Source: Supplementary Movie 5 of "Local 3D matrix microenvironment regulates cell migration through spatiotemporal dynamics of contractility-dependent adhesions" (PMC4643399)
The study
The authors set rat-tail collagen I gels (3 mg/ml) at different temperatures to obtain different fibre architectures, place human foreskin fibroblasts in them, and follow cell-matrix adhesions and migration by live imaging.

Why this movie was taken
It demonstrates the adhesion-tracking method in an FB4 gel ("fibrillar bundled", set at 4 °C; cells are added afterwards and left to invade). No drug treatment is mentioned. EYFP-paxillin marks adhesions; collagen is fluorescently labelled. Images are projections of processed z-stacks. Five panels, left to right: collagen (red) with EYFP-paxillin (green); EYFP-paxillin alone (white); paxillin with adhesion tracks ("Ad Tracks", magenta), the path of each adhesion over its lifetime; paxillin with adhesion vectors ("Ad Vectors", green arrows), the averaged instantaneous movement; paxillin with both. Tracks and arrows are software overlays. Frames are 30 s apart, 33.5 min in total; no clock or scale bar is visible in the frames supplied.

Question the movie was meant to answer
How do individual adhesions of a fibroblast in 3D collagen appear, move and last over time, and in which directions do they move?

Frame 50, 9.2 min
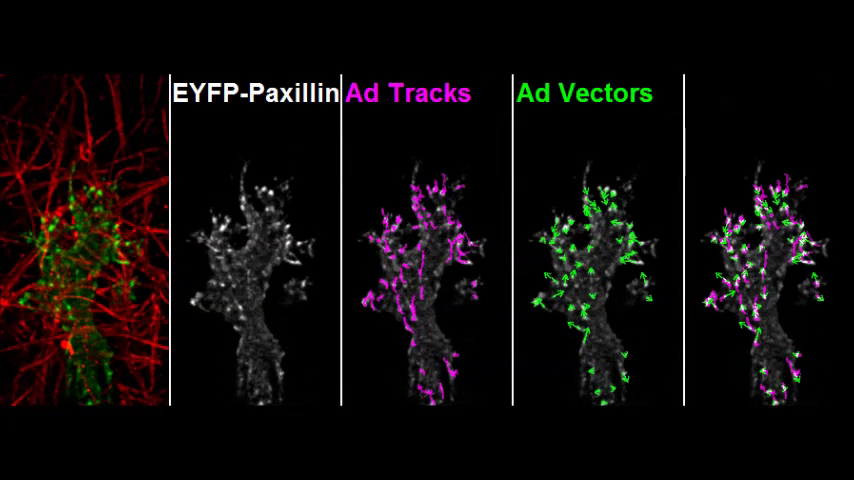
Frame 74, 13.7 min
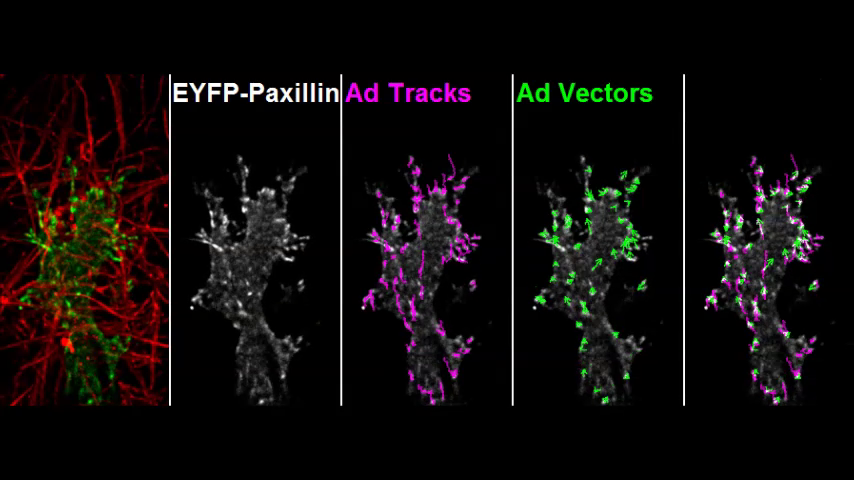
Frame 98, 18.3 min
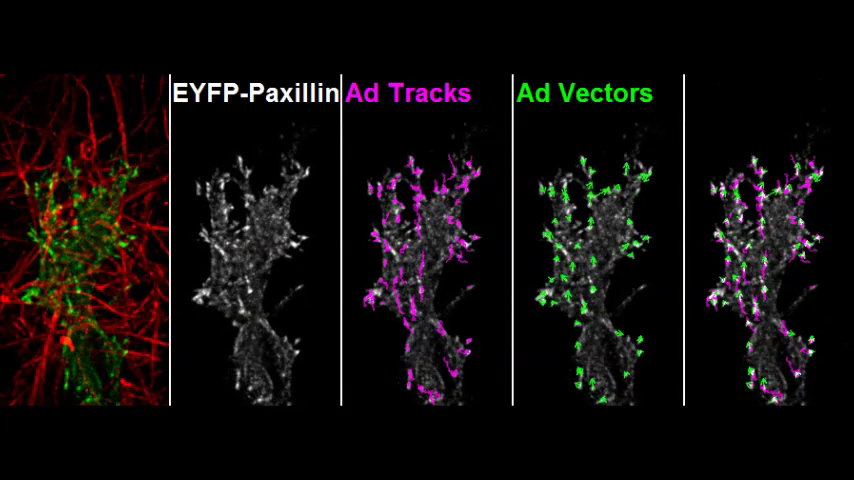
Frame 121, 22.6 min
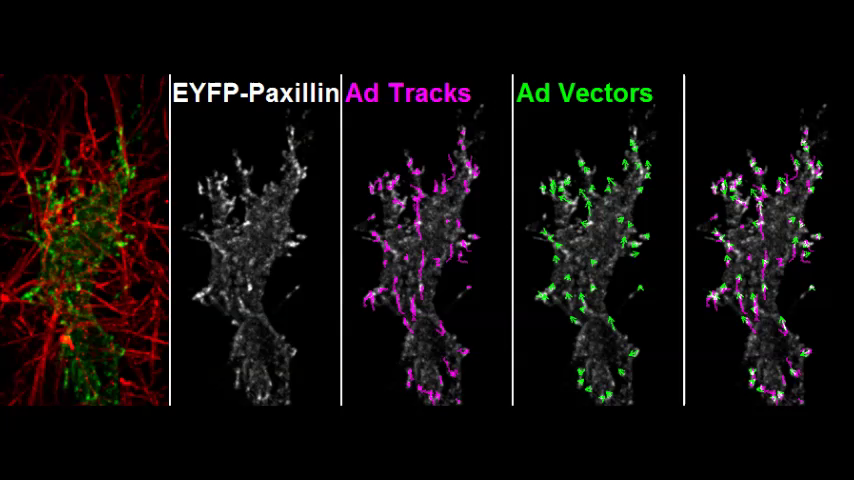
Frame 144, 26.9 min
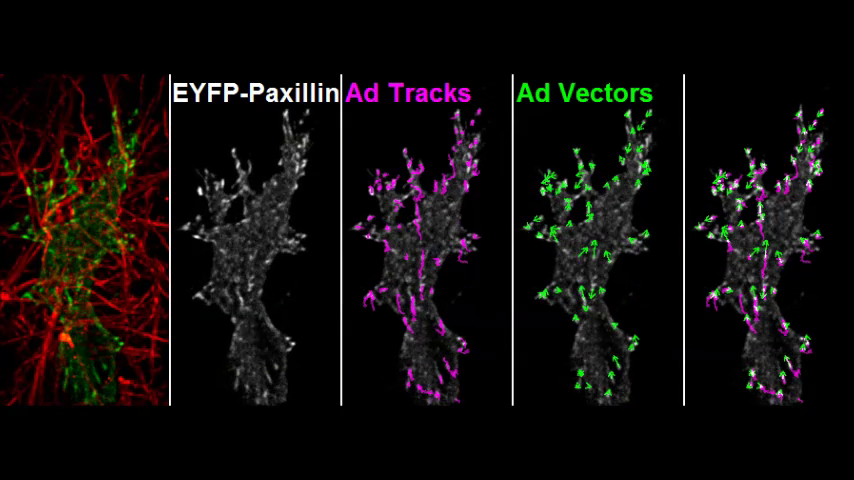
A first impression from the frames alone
The place where the matrix converges seems to move forward with the front, so the same region switches from pulled-back to carried-forward. Seen: until about 9-10 min the collagen and many adhesions under the front move rearward. After about 10 min collagen in that region moves forward, like the collagen under the body, while from about 24 min collagen farther out, ahead of the outer process, is drawn back. Inference: the point of zero matrix displacement is not fixed in the gel. It moves outward as newer grips form farther ahead, so an adhesion's direction would depend on its position relative to the current outermost loaded grips, more than on its age. This would explain with one rule why front adhesions reverse and body adhesions do not. Established: contractile cells draw matrix inward from both ends, so convergence alone is expected. The advancing neutral line and the switch at about 10 min are the less expected part.

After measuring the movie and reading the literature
Where collagen converges moves forward in one cell
In one fibroblast crawling through collagen, the zone towards which fibres are drawn travelled forward over half an hour, so some fibres first pulled back by the front were later carried forward, but other cells did not clearly show the same steady advance.

Two things must be said first. The cause could not be tested: there is no force or myosin signal, and the blebbistatin movie (Movie 9) is realigned at 5-min steps. And the steady advance described below was seen in the main movie but in none of the 4 other movies measured.

A fibroblast in 3D collagen draws matrix back at its front and forward under its body; the source paper says so. In this cell, the place where the two movements meet is not fixed in the gel. Collagen under the front moves rearward until about 10 min and forward afterwards; farther ahead it is drawn back at 0-9 min and again from about 24 min. Of 7 fibre landmarks at or ahead of the front, 4 turn once from rearward to forward at 5-11 min, 1 turns repeatedly and 2 stall; all 3 body landmarks move forward throughout. The half-way point between front and body velocities, which rigid drift cannot move, advances from y 266 to 150 px, while landmarks move at most 16 px. Synthetic fixed lines were recovered within 2 px. On the left side it advances to 13.5 min and then stays; the right side is too noisy.

The 10-min switch is not just a passing line. Convergence drops from 2.4 to 0.4 px per 3 min and later recovers, which suggests (inference) that the old front pull slackened.

Adhesions move with local collagen (Spearman 0.60). Position relative to the zone predicts direction (AUC 0.78) better than age (0.59), but barely better than plain position (0.74; interval of the difference reaches zero). Close to the zone, old adhesions moved forward and young ones rearward or hardly at all, which speaks against position alone.

That newer outer grips move the zone is not supported: the zone had made most of its shift before the right process extended, and in Movie 8 the front advanced about 150 px with no shift for 11 min. In Movie 4 the shift is small and fades, in Movie 7 it goes forward, back and forward, and in Movie 6 it is noisy.

The paper's Fig. 4 shows this cell but not collagen velocity; Figs 2, 5, 6 and the supplement text do not plot it either. Nearest opened work states that the convergence zone moves in tandem with the leading edge and body in crawling cells. What remains is one measured case in collagen, with reversing fibres. The same group's 2021 paper was not opened.

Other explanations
1. Stage or gel drift: cannot move the half-way point; as full explanation ~0.05. 
2. Slackening of the old front pull at 10-22 min with recoil, then a new pull: supported by convergence 2.39 -> 0.43 and back to ~2 and by several front landmarks turning or stalling together at ~11 min. Does not alone explain 188 -> 150 px. As main cause of the 10-min switch ~0.5. 
3. Zone fixed to the contractile part of the cell and simply carried by migration, not set by grips: fits equally; no marker to test it; ~0.5. 
4. Measurement geometry: late in the movie the right process enters the top strip used as front reference, and branches at two depths are averaged in one profile. Could distort late positions, not the early landmark reversals; ~0.15 for the late part. 
5. Adhesion age: weak overall (AUC 0.59) but clear near the zone, so a joint effect of age and position is not excluded.

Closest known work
Nearest opened: PMC11142150 (passages): cell body, convergence zone and leading edge 'move forward on average in tandem in migrating cells', with substrate pulled rearward at the front. Same: travelling convergence zone. Differs: mostly cytoskeletal flow and a model, not collagen in 3D. Left as new: the same seen in collagen around one fibroblast, with individual fibres reversing. 
PMC9098560 (opened, passages): time-dependent 3D collagen displacement around bladder cancer cells, opposite at front and rear and changing between steps; no zero-line tracking or adhesions in the passages read. 
PMC9691290 (review, passages): cites Doyle et al. 2021, PMC8082573, on anterior contraction and matrix prestrain. That paper was NOT opened; it may already contain this. 
PMC4499882: search listing only, not opened.

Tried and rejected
My first draft said the zone tightly follows the front in Movies 6 and 7 and jumps in steps in Movie 8; the numbers do not bear this out and it is withdrawn. 
Adverse measurements, half-way point: Movie 7: 401, 362, 283, 269, then back to 322, 332, 350, then 310, 279, 276 while the front moved 292 -> 192. Movie 6: 187, 201, 172, 162, 189 to 18 min (no net shift), then 146, 132, 128, then 161, 438, 320, 241. Movie 4 left side: 299 -> 257 at 4.5-22.5 min while the left front moved 194 -> 98 px from 1.5 min, then scattered from 157 to 396 as convergence faded. Movie 8: 292-318 to 11 min while the front went ~200 -> 48-74; the later 264-152 comes when the cell fills the front reference and the field soon moves all one way, so it is not evidence for a jump. 
Other: raw zero line rejected as main measure; right-side profile too noisy; linear regression R2 0.01-0.07; first analysis of other movies gave no output and was rerun. Not run: lead/lag of zone and front, blebbistatin, raw 3D stacks.

